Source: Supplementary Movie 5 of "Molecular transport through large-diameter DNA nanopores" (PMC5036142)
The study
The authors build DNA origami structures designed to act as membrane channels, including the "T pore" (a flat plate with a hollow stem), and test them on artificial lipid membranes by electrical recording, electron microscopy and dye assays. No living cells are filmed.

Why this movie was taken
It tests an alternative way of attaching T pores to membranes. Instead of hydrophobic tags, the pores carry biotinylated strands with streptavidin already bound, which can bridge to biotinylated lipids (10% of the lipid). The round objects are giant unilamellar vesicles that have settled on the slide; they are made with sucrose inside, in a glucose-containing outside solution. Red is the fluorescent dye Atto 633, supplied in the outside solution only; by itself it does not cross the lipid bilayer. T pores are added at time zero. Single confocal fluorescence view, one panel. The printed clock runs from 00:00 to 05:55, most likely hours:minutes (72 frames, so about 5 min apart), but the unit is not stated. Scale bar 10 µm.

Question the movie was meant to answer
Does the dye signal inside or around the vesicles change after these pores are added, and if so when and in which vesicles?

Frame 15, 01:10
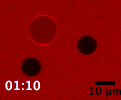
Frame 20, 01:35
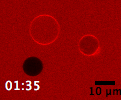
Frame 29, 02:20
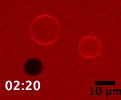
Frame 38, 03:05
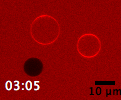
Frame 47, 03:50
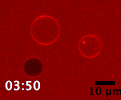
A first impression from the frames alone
The dye rim appears only as each lumen fills, although the outer leaflet was in dye from the start. Seen: sealed membranes show no bright rim for about 1 h (largest), about 1.3 h (second) and 3 h (third). Each rim then emerges as that lumen fills: within minutes in the largest, over about two hours in the third. Inference: dye may bind the inner leaflet preferentially, or pore binding or insertion may create dye-binding sites just before leakage. A third reading, not raised in the notes, is optical. Against a dark lumen, blur lowers the edge signal to about half the bath level, so a weak rim already present on the outer leaflet could be hidden and show only once the lumen brightens. These readings give different meanings to the rim as a reporter of insertion.

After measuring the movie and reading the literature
Dye rim may be hidden before vesicles fill
The bright dye ring that seems to appear on three artificial vesicles as they fill was probably partly there already on the outside, hidden by blur against the dark interior, and grew when dye also reached the inside.

First, what failed. The control that should have shown no hidden shell, dextran in the same vesicle as Movie 1, gave a weak one of 0.13. Movie 1's own dark shell, 0.154, is close to it and is not counted. Dye on both sides of pore-free vesicles, the decisive test, is not in these data.

The vesicles are lipid bags in red dye. Seen in 3 of 3: no bright outline while the interior is dark, then an outline that grows with filling to about 1.4-1.56 times bath. The same growth occurs in the single vesicles of Movies 1 and 3.

The question is whether the outline is new or was hidden. Blur turns the dark edge into a ramp, and a faint shell on it shows only as a sharper shoulder. V1's edge goes from half to 95% height in 0.73 px; the model without a shell predicts 1.54. Joint fits prefer a dark shell in 3 of 3 vesicles, at 0.55-0.65 of the filled value. Without one, the dark state would need 40-47% less blur and would still fit worse. The dextran signal nearly goes with 14% less blur, which a shorter wavelength could explain, but that is inference. I trust existence of a dark shell moderately and its size little: the same V3 ring frames gave 0.306-0.464.

Two equal leaflets would make the shell rise in a straight line with lumen dye. V1 is flat before leakage, as expected, but V3 stays flat to lumen 0.46 and then catches up. So inner-face loading is a plausible cause, untested.

Figures in the supplement help. Alpha-hemolysin, with no DNA, gives a rim, and one pore-free vesicle has a partial bright rim with patches for 6 h (Supplementary Fig. 21). Dark vesicles with rims also occur in Supplementary Figs 17b, 18d, 19a. Other pore-free controls (Figs 3d, 4e, Supplementary 18e) show none by eye. Pores are therefore not required for a rim, though they could add to it.

The source shows rims but, in the passages read, only plots lumen signal. Supplementary Fig. 20 was not viewed, caption only. Dye binding to Egg PC is known (PMC3913624). What remains is modest: in this movie the rim's timing is probably exaggerated optically, and it should not be read as a reporter of pore insertion.

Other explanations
1. Inner leaflet binds preferentially, or outer nearly bare: about 15%. For: no visible rim while dark, and subtracting the dextran control's 0.13 as a bias would leave a dark shell of only 0.04-0.065. Against: zero shell needs a dark edge 40-47% less blurred; dark vesicles with visible rims in Supplementary Figs 17b, 18d, 19a, 21b, 21c.
2. Pore binding or insertion makes the dye-binding sites: about 12% as main cause. For: labelled T pores accumulate on a vesicle over hours (Supplementary Fig. 19b); V1's ring rises further after filling (0.301 vs 0.347); V3's shell grows late. Against: V1's dark shell is flat; rims with alpha-hemolysin and on a pore-free control.
3. Focus, flattening or shape change: about 8%. For: fitted radius changes in V1 (14.92 to 14.60 px) and V2 (10.12 to 10.94), and V3's wanders. Against: all three vesicles gain the rim at their own filling time, not together. Saturation is unlikely: bath about 140 of 255, saturated pixels steady at 61-73 in sampled frames.

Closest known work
PMC3913624 (passages opened) is nearest: many of 32 water-soluble dyes bind Egg PC bilayers. Same: free dye on a similar membrane, and warning of misleading signals. Differs: small vesicles in bulk, Atto 633 not in the passages read. Left as new: only the possible optical masking and timing of the Atto 633 rim in three vesicles.
PMC6906287 (passages opened): similar GUV influx assay with a DNA nanopore and sulforhodamine B; no rim analysis in the passages read.
PMC5036142 (source, opened): shows rims, no discussion found.
Other search hits not opened.

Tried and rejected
Step plus symmetric Gaussian: dark shells of mostly 19-36 grey levels, but mostly 14-41 on the dextran channel, so biased. Empirical ring template: injected shells of 15 and 30 returned rises of about 5 and 11, so it cannot tell zero from weak; not used. First V3 joint fit (chi2 241) was spoiled by the clock text and redone. Clipping correction did not remove the dextran control's 0.13. Published pore-free controls could not be measured, because figure files were not in the sandbox.

